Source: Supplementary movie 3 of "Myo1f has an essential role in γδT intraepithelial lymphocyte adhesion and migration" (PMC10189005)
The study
The authors use knockout mice to test what long-tailed class I myosins, Myo1e and Myo1f, do in γδT intraepithelial lymphocytes (IEL) of the mouse small intestine, including adhesion and migration.

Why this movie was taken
It is the wild-type condition of a 2D chemotaxis assay, to be compared with Myo1f-/- cells and with wild-type cells given a CCR9-blocking antibody. Purified wild-type γδT IEL (2 x 10^5) were seeded for 30 min at 37 °C in a collagen IV-coated µ-Slide Chemotaxis chamber and non-adhered cells were removed. CCL25 (100 ng/ml), the ligand of the receptor CCR9, was added in the left side plug immediately before imaging. Single greyscale panel; it appears to be transmitted light, with no fluorescent marker described. One frame every 30 s for 30 min (61 frames), played at 10 frames per second. No clock or scale bar is visible.

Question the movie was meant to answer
How do wild-type cells behave over 30 min with CCL25 supplied from the left, and does any movement have a preferred direction?

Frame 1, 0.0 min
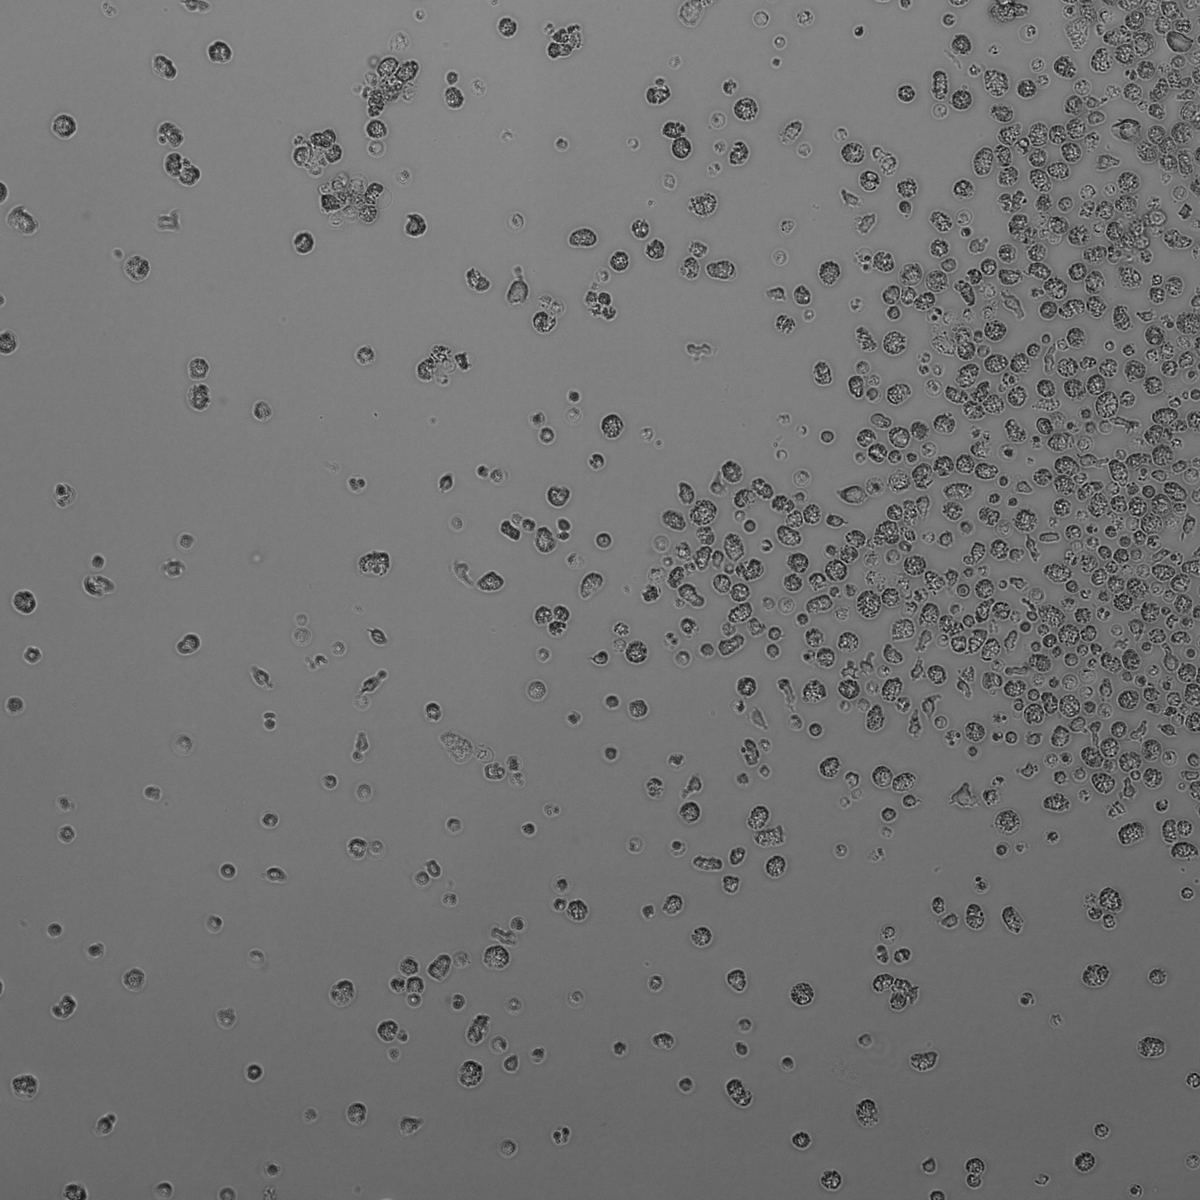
These are γδT intraepithelial lymphocytes, T cells that normally patrol the small-intestinal lining, squeezing between epithelial cells and along the basement membrane. Collagen IV, a basement-membrane component, is their substrate here, and collagen-binding integrins probably hold them to it. CCL25, made by small-intestinal epithelium, acts through CCR9, a Gαi-coupled receptor; in other lymphocytes such signalling activates integrins and polarises actin into a leading front and a contracting rear. Long-tailed class I myosins tie actin to the plasma membrane, so they could affect both adhesion and protrusion. This wild-type run asks whether intact cells read CCL25 as a direction.

At the start the population is mostly unpolarised: most cells are round or slightly oval with granular interiors, and only a minority are tapered or drawn into a tail, which suggests that some had already polarised during seeding. Sizes vary widely, and the small or pale bodies may include dying cells, debris or other cell types. A few cells sit in clumps. CCL25 has only just been added, so its gradient has probably barely formed. Cells are crowded far from the source and sparse toward it, so even undirected wandering could produce net spread toward CCL25; individual tracks will matter more than the shifting crowd.

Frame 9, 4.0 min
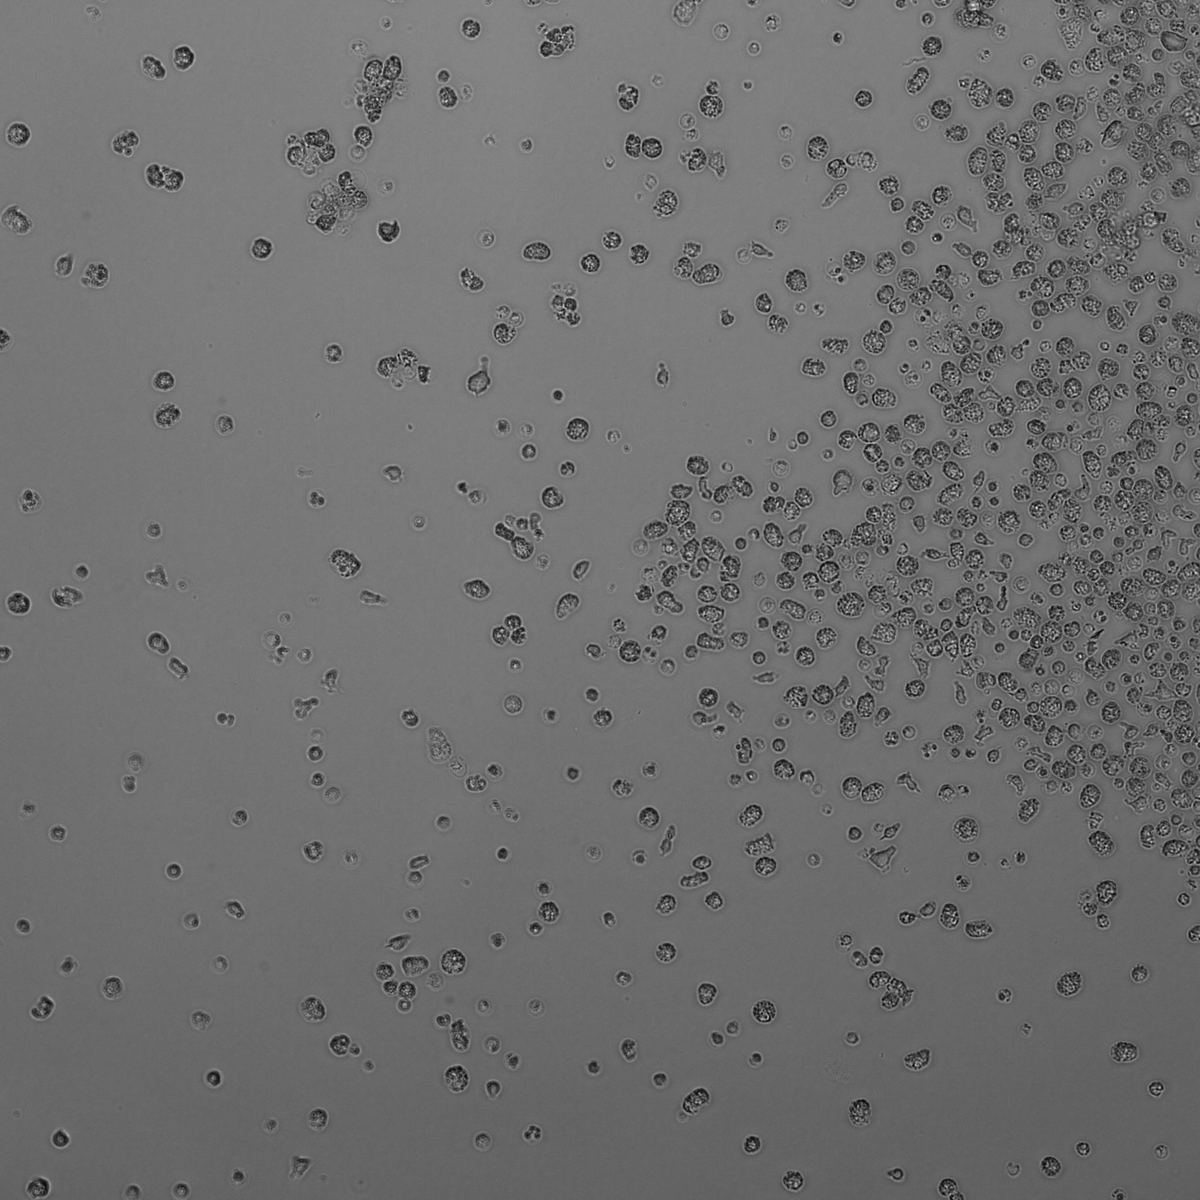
Two kinds of movement are now separable. Many round cells shift toward the CCL25 side by about one to two cell diameters, steadily and without a front or tail. Cells far apart take nearly parallel paths, so fluid flow is probably carrying loosely attached cells; weak chemotaxis by cells that barely polarise is less likely. Other cells and some clumps hardly move, probably because they adhere more firmly, and this mismatch argues against stage drift alone.

A minority crawl. A tailed cell in the sparse region travels several body lengths mostly across the expected gradient, with its thin tail trailing, as expected if actin pushes the front and myosin II retracts the rear. A small pale cell in the gap beside the crowd repeatedly elongates and regrows a tail, so some pale bodies are live lymphocytes. A tapered cell at the crowd's edge spreads and rounds almost in place. Wild-type cells can thus polarise here, but the shared shift toward CCL25 does not yet show that they steer.

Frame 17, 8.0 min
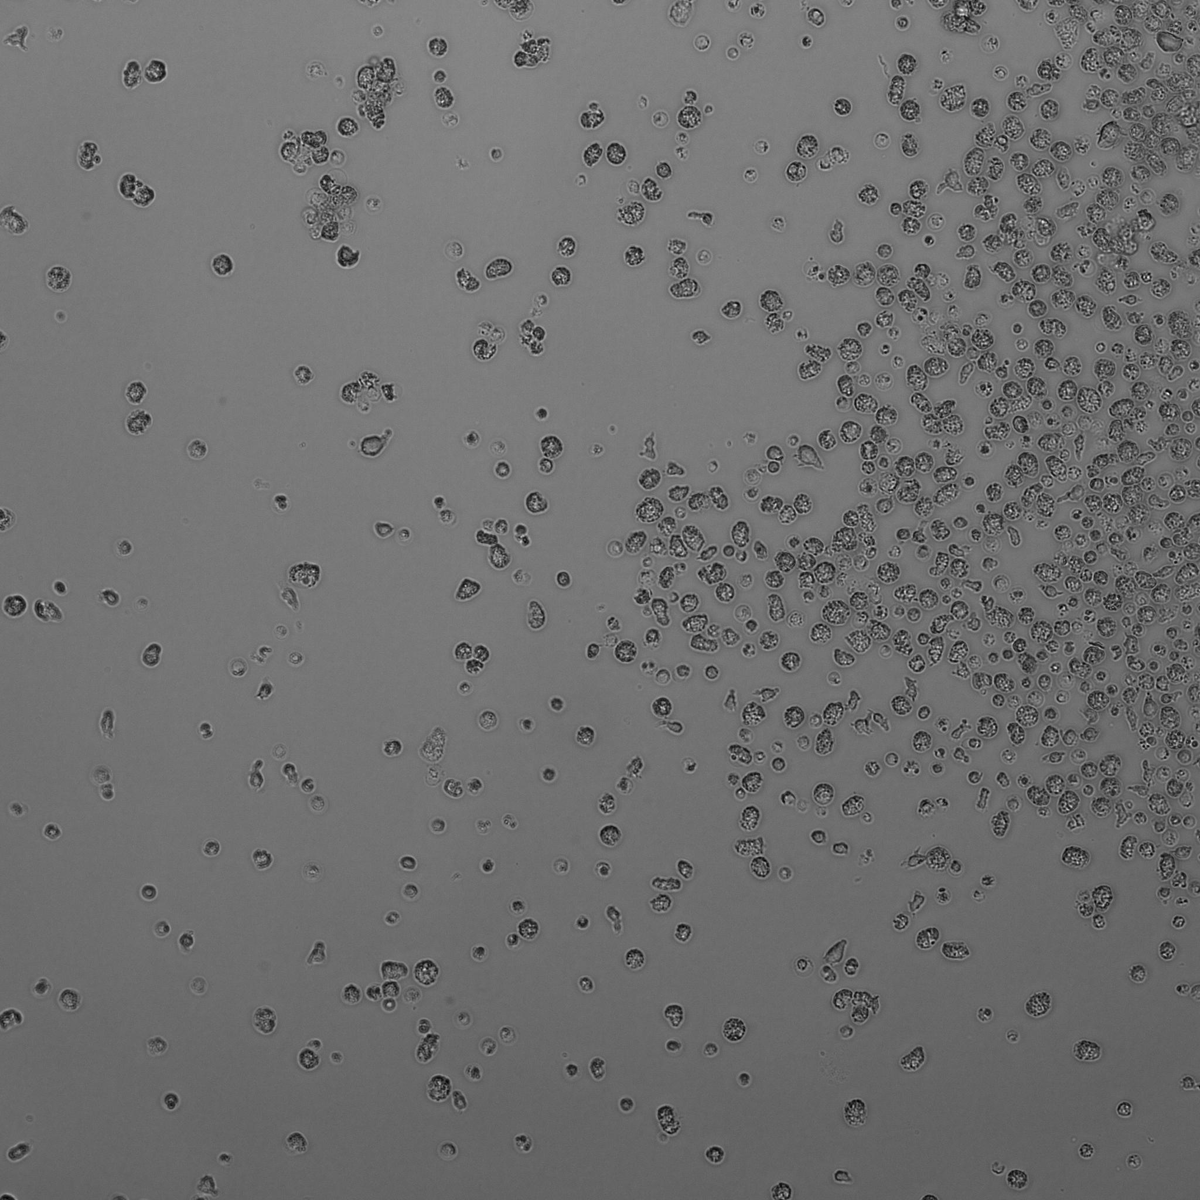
The same two behaviours continue, and one crawler now clearly outpaces the drift. The large tailed cell travels about four body lengths obliquely toward CCL25 with its tail behind, at least twice the shift of the round cells and clumps around it. Other crawlers do not share its heading. The pale cell in the gap moves across the expected gradient to the crowd's edge, then slows, perhaps because neighbours obstruct it. Another tapered cell also crawls crosswise, with almost no drift toward the source, while a third advances toward CCL25 against the sideways tilt. The crowd-edge cell fans out, then tapers and gains about a body length, so it is no longer spreading in place.

Round, unpolarised cells keep gliding toward CCL25 by roughly a diameter, with a shared slight sideways tilt. Clumps differ: some hardly move, but others, including clusters of rounded cells, are carried along as whole units over similar distances. A clump with no common front can hardly steer, so flow acting on unevenly attached cells still fits best.

Actin protrusion and rear contraction probably drive the crawling, but steering by CCR9 remains unproven; the gradient may still be developing.

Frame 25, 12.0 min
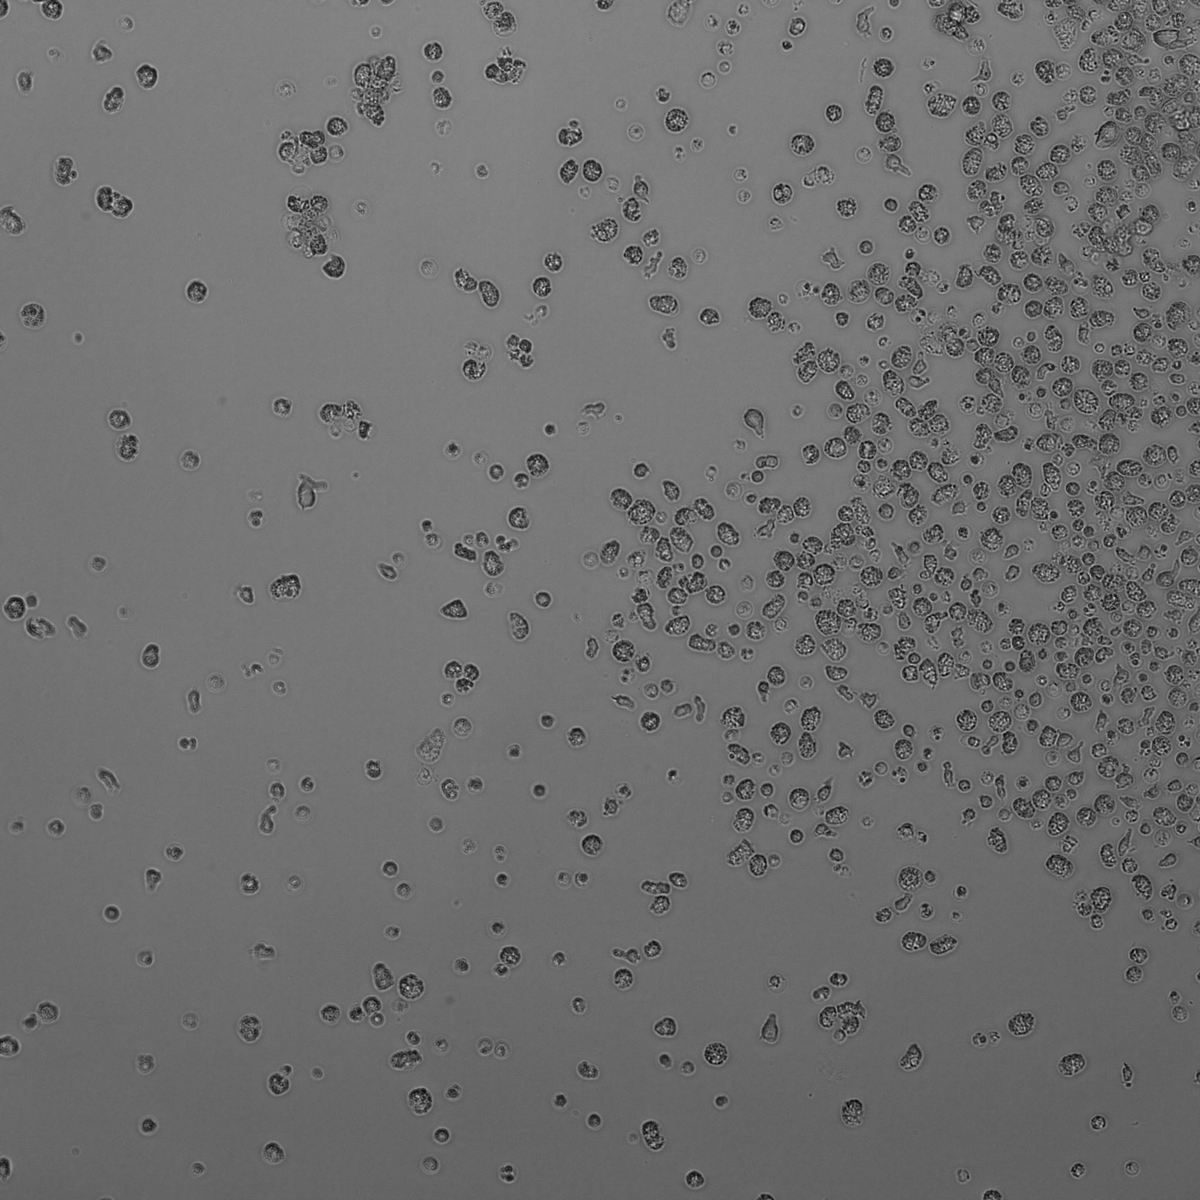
The best crawlers are now actively remodelling and turning, but they still share no single heading. The crowd-edge cell spreads into a broad, angular shape, then tapers again as it advances into the open gap. It gains ground toward CCL25 but also moves sideways against the round cells' drift, so this is its own motility, probably cycles of actin-driven spreading and myosin II-driven rear retraction.

A small pale cell first crawls across the expected gradient, then turns toward the source after about 10 min, as CCR9 steering or a random turn could produce. The large tailed cell travels nearly three body lengths obliquely toward CCL25, exceeding nearby drift. Against a uniform response, another tailed cell beside the crowd moves crosswise, then stalls.

Most round cells still drift without polarising, but the drift is weakening: they gain only about half a diameter toward CCL25, little more than half as much as in the previous four minutes, while their sideways shift stays similar. A relaxing flow, or cells gripping the collagen more firmly, would do this. A response to a building gradient would be expected to grow instead. More crawlers now gain ground toward CCL25, but these few tracks do not establish chemotaxis.

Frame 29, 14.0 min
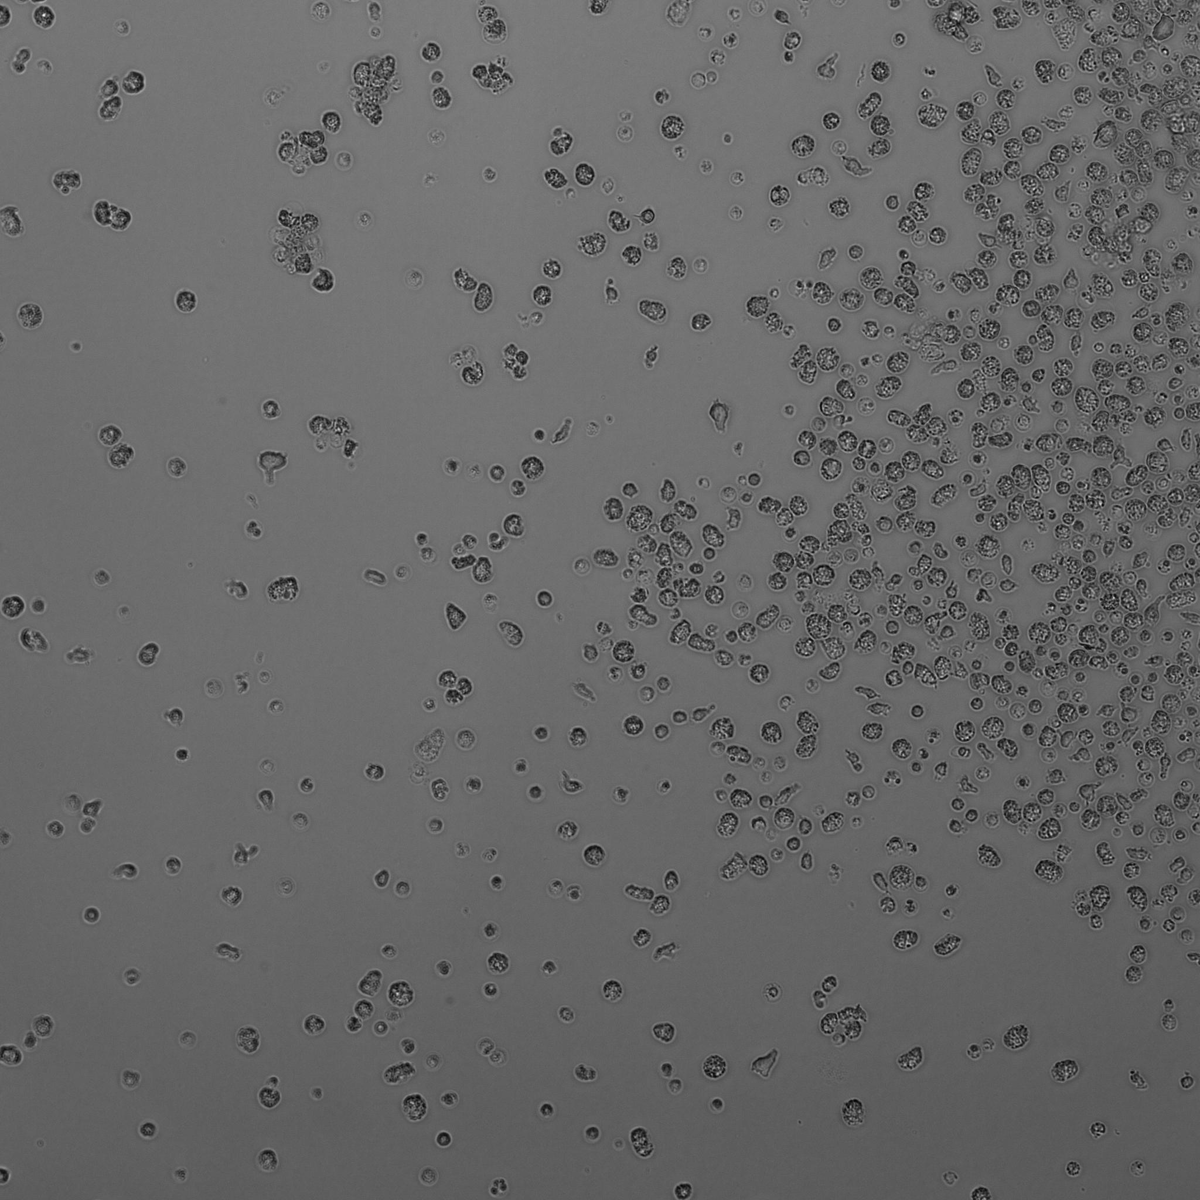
The crawlers keep turning and reshaping faster than they gain ground. The crowd-edge cell shortens its tail, broadens into an angular form by 13.5 min, then tapers again, advancing just over a body length almost straight toward CCL25. The large tailed cell flattens and changes axis, then extends a broad front ahead of a thin tail, moving obliquely toward the source. Such cycles fit repeated actin protrusion and delayed rear retraction. Another tapered cell, in the sparse region below the crowd, moves mainly crosswise, so headings still disagree; turning at random remains as plausible as CCR9 steering.

Round cells shift only about a third of a diameter, nearly as much sideways as toward CCL25, so the common drift has slowed again and turned. Two of the clumps shift somewhat farther as whole units, while a neighbouring clump and some single cells stay put. Slowing together while differing from neighbour to neighbour strengthens passive carriage with uneven adhesion as the explanation for the common drift.

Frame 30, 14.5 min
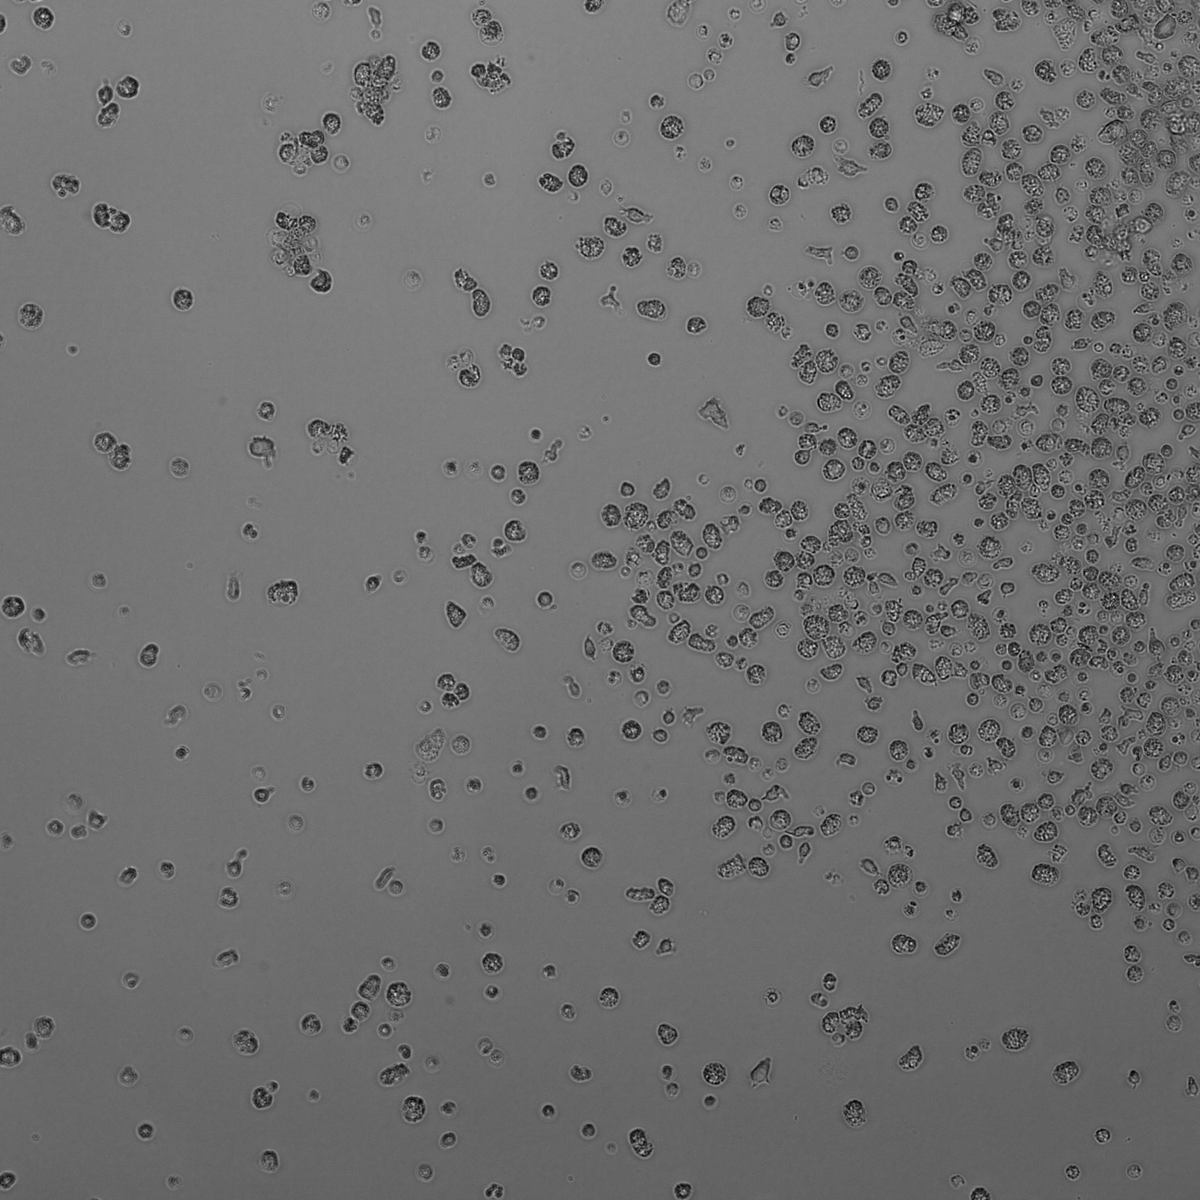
Within a single 30 s step, the polarised cells reorganise their shape more than they move, so their protrusion and retraction cycles run on a scale of tens of seconds. The crowd-edge cell, tapered with a tail at 14.0 min, is now a broad triangle narrowing to its rear, yet it has gained only a fraction of a body length toward CCL25. The large tailed cell does the reverse: its wide front becomes compact and its tail shortens as the body moves about half a length obliquely toward the source. This pairing fits actin-driven spreading followed by myosin II-driven retraction, though neither protein is visible here.

Several small cells elsewhere also switch between tapered, angular and rounder forms, so this remodelling is not confined to the best crawlers. Most large granular cells stay round and shift only slightly. So short an interval adds nothing decisive about CCR9 steering.

